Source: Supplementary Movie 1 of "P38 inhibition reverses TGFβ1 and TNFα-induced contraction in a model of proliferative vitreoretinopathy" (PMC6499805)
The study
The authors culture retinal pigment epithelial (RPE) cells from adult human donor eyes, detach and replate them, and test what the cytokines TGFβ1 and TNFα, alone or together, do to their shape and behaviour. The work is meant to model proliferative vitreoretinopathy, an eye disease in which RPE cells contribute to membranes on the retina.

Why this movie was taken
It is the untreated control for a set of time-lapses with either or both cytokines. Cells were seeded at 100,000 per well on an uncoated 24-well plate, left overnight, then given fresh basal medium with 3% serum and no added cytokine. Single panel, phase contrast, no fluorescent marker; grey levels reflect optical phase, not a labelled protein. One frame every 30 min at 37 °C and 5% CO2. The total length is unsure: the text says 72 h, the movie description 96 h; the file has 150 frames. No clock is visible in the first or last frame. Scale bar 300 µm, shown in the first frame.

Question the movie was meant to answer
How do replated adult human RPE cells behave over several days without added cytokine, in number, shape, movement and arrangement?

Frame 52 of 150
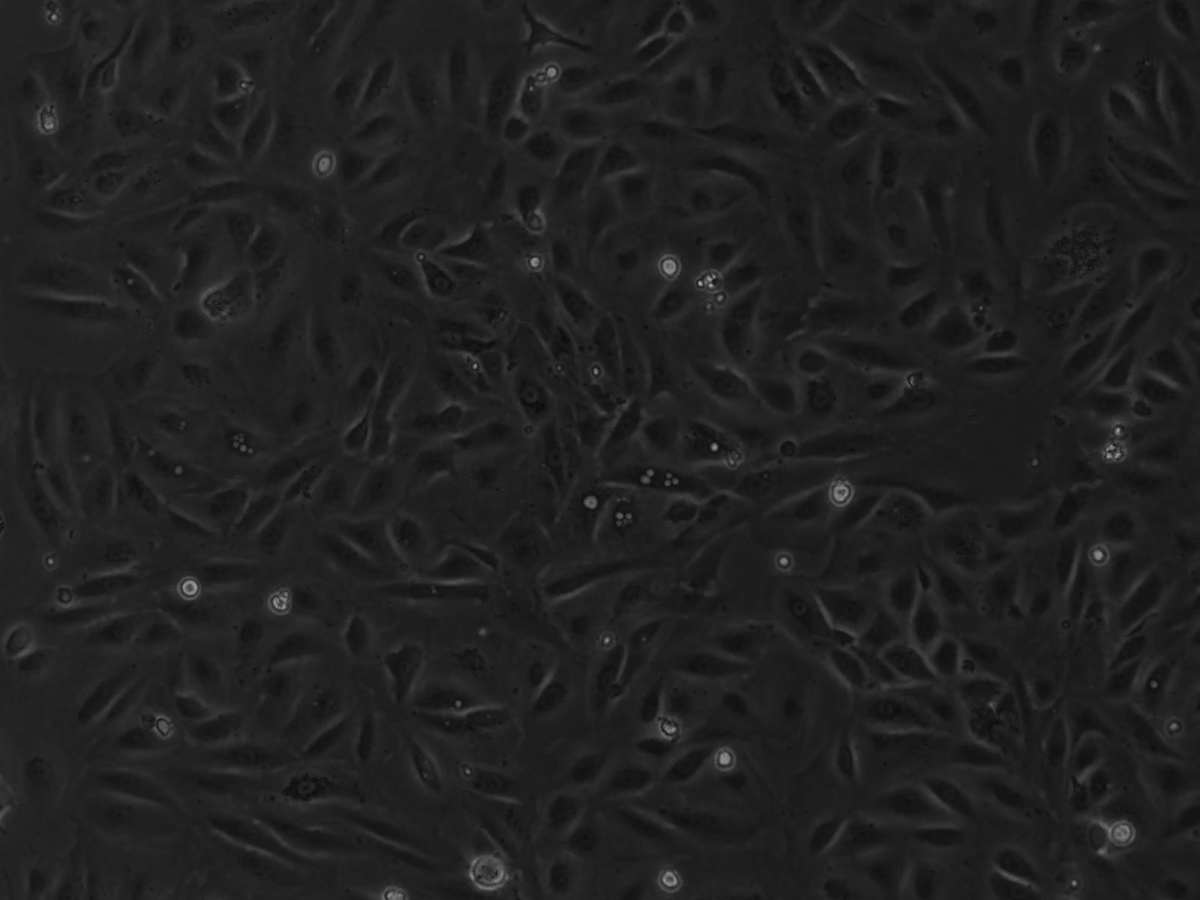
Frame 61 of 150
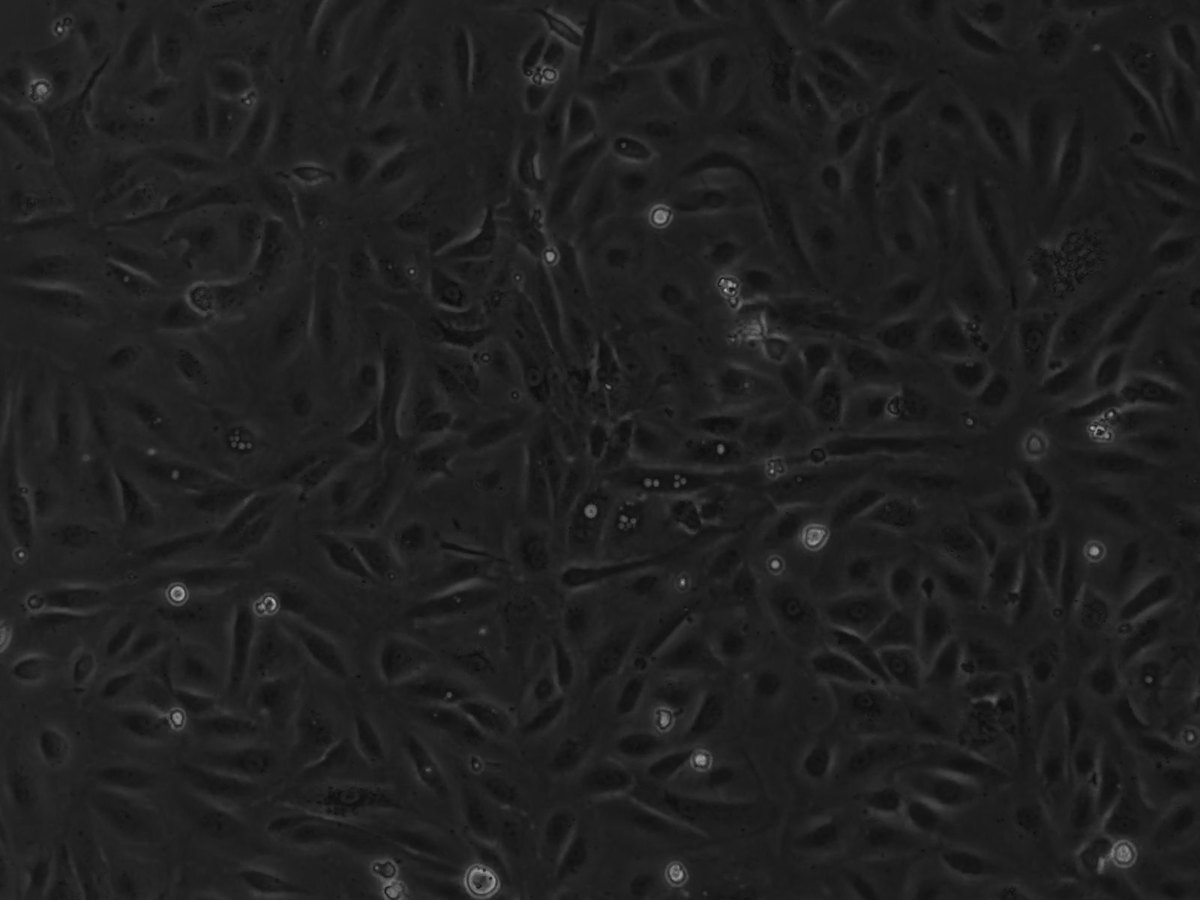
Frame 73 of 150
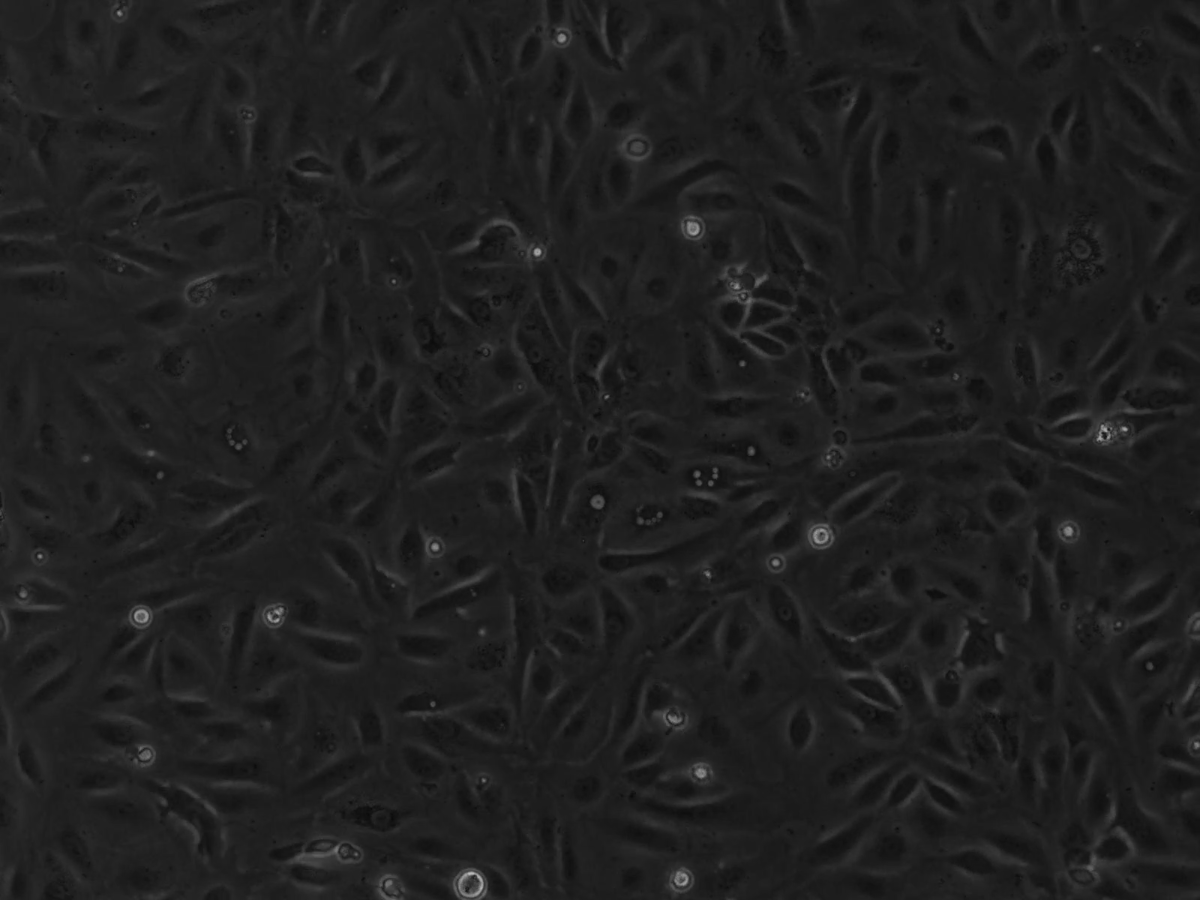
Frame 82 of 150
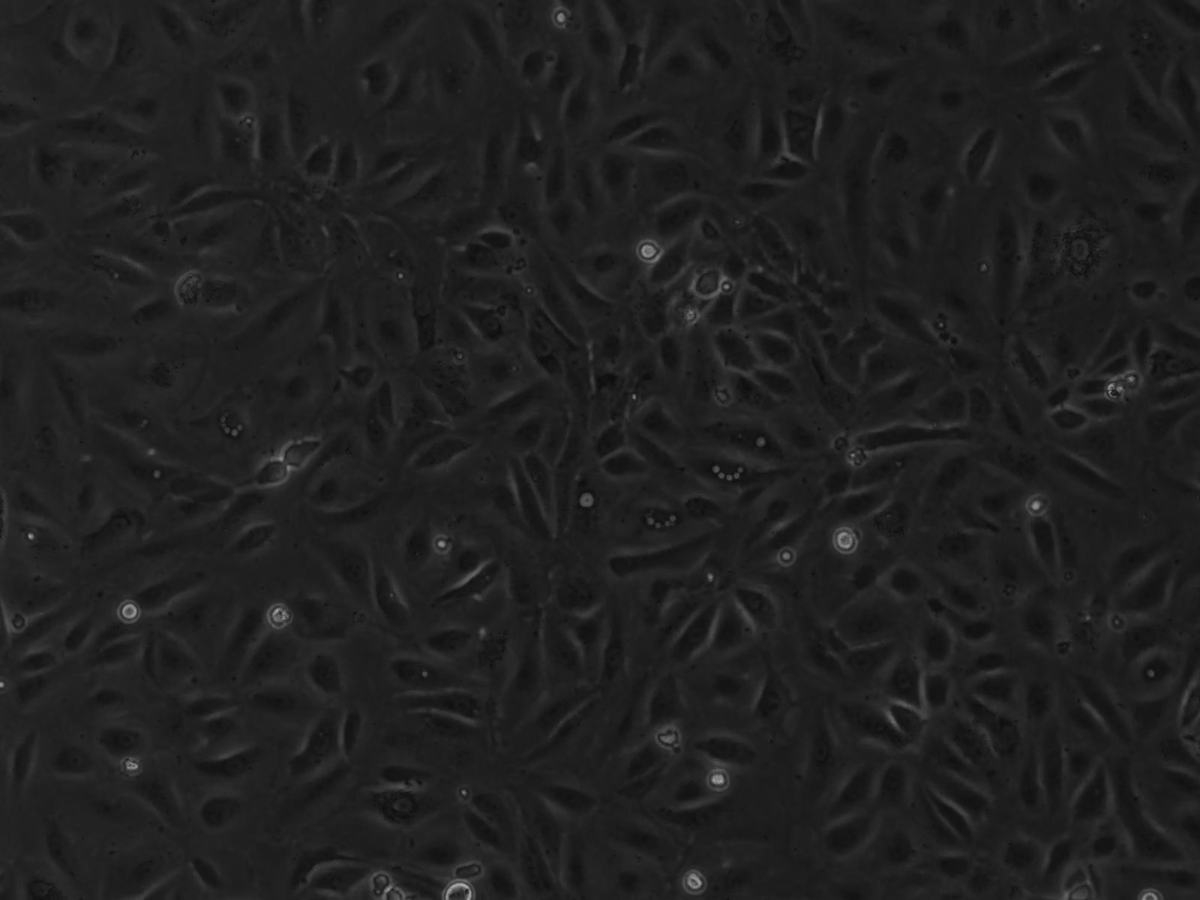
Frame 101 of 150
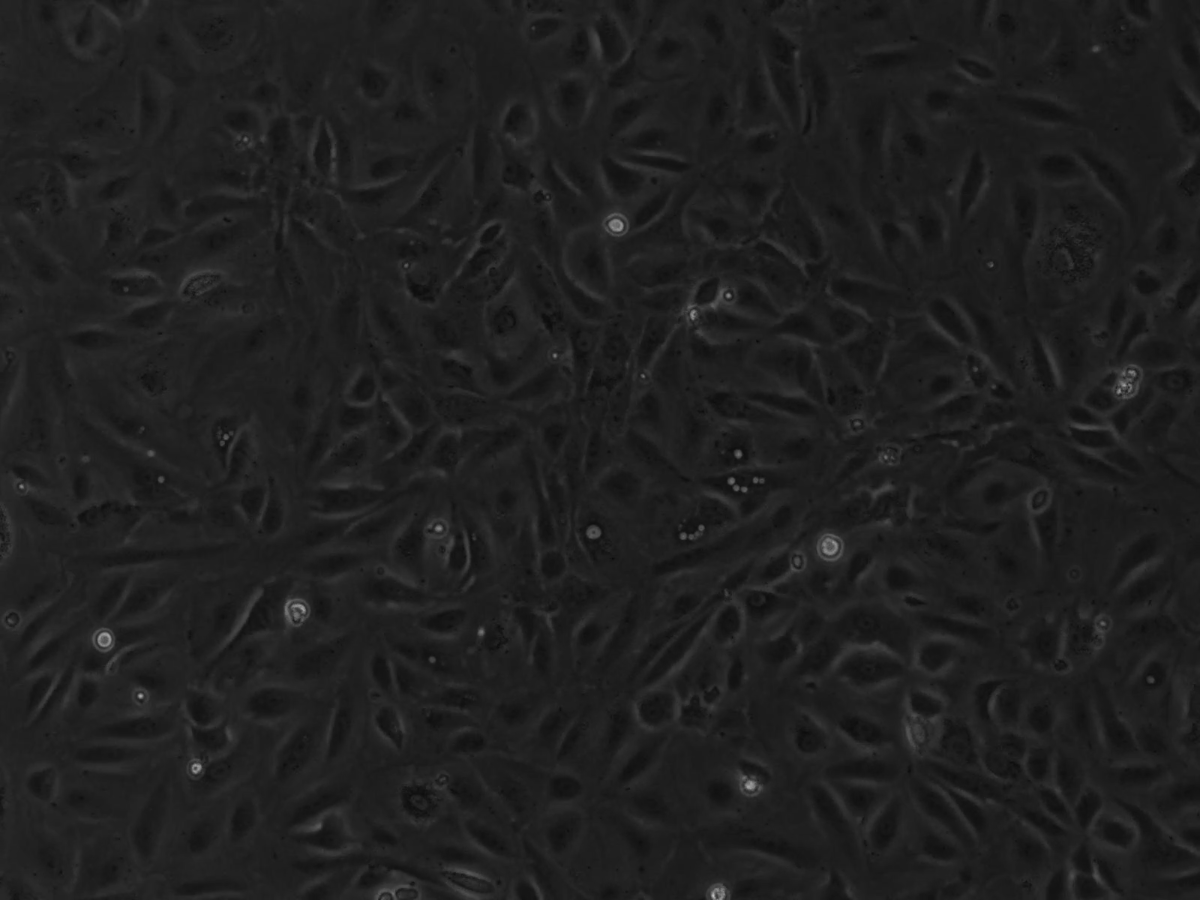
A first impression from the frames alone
A cell respreads after about 21 h of rounding, and the time course of rounding seems to predict outcome. Seen: this sphere stays round from about frame 51, then flattens within half an hour near frame 95 into an attached granular lens. Elsewhere, fast rounding (about 0.5-1.5 h) usually left two cells, whereas slow or prolonged rounding often ended in one respread cell. Inference: a long-lived, reversible, weakly attached state exists beside mitosis and death. In proliferative vitreoretinopathy, cells able to survive rounded and then reattach would be effective at spreading. It also warns against scoring round cells as dead or mitotic.

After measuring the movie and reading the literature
One eye cell stayed round 22 hours, then respread
In an untreated culture of human retinal pigment cells, one attached cell balled up within about an hour, stayed round for about 22 hours and flattened again as what looks like a single living cell, but the film cannot say whether this was a stalled cell division or a temporary loosening from the dish.

First, what could not be tested: no chromosome, viability or adhesion marker exists in this film, and duration against fate was scored by eye, not blind. So cause is open and the predictive claim is weak.

The event is real, in one cell. A flat pigmented RPE cell near the bottom edge lifts at frame 50, is round by 51-52, and is segmented in every frame to 94. At 95 a single granular lens lies in its place and becomes a flat cell followed for several more hours. That is about 22 h at the stated interval. No stage jump or splice occurs at either end. Clipping by the image edge leaves a small chance of a lost daughter.

It is rare here. Of 15 bright-object tracks lasting 12 h or more, two ended in respreading and a third is ambiguous; the rest persisted, moved on or broke up. Only the focal cell was shown to be flat beforehand. Most long-lived round objects therefore did not behave this way. The caution against calling every round cell dead or dividing stands, but on few cases.

Was it a stalled division? The cell rounded as quickly as dividing cells do, made a large ball, and was two-lobed for about 2.5 h before spreading as one. Drug-arrested cancer cells slip out after 12-30 h. Against this, no drug was present, no chromosome plate or doubled nucleus was seen, and spheres of other origin also spread abruptly. A size comparison gave only one clean divider and was inconclusive. I leave the two mechanisms about even; a state separate from mitosis is not shown.

The link between time course and outcome is true as a description: at least 15 brief roundings gave two cells, about seven longer ones gave one, five of these only partly rounded. This mostly restates that normal mitosis is brief. Entry speed fails on the focal cell itself.

In other movies, 1 of 3 opened has a clear shorter case (TGFβ1, about 5-6 h), one a probable case, one none; 0 of 3 repeat 22 h from an attached start.

The source paper does not report it in the text searched, Figs 1, 5, 6, or the supplementary text. The nearest paper opened describes viable round cancer cells that reattach; RPE cytokinesis failure is also known. What remains new is one well-tracked primary RPE example. The disease link is speculation.

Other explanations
1. Identity swap, about 0.04: against, segmented every frame f51-94 and the lens takes its exact place with granules, no sphere left nearby.
2. Division with one daughter lost below the frame, about 0.05: for, clipped lower edge; against, both lobes largely in view at f89-93 and one ball at f94.
3. Dead cell eaten by a neighbour, about 0.03: against, a full-sized textured cell follows; a sphere elsewhere that vanished at f49-50 left dark fragments.
4. Late attachment of a floating seeded cell: excluded for the focal cell (flat before f50), likely for several others present from the start.
5. For 'time course predicts outcome': normal mitosis is short and gives two cells, so long events are non-divisions almost by definition (about 0.8). Entry speed fails on the focal cell itself: fast in, no division.

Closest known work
Nearest: PMC8124513 (opened at passages): HeLa, C33a and SW620 shed viable round cells that reattach; most floaters arise during or just after division; floaters can suddenly settle. Same: living round cells respread. Differs: cancer lines, free-floating. Left as new: one primary adult human RPE cell followed from flat to round (about 22 h) to flat.
PMC3006339 (passages): drug-arrested cancer cells, mean time to slippage 12.4-30.4 h. Same: long round phase, exit without division. Differs: drug, cancer lines.
PMC4854907 (passages): RPE multinucleation by failed cytokinesis. Same: RPE failing to divide. Differs: no long round phase in the passages read.
PMC2773739 (listing only): adhesion of dislocated RPE as an initial step in PVR.

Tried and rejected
Chromosome state, viability and adhesion cannot be tested in phase images. Blind scoring of duration against fate, which the claim needs, was not done: only 114 of 227 candidates were viewed, unblinded, one scorer, so no p value.
Automatic detection mixes debris, floaters, late attachers and true rounding, and misses about half of 15 known divisions; no automatic duration-fate statistic is offered. Nuclear count after respreading was inconclusive. Step size did not separate attached from loose spheres: about 3 px median for the focal sphere (track 29), 3-12 px for others, so 'weakly attached' is untested. A TNFα-movie sphere vanishing beside a cell at f104-105 was not counted.

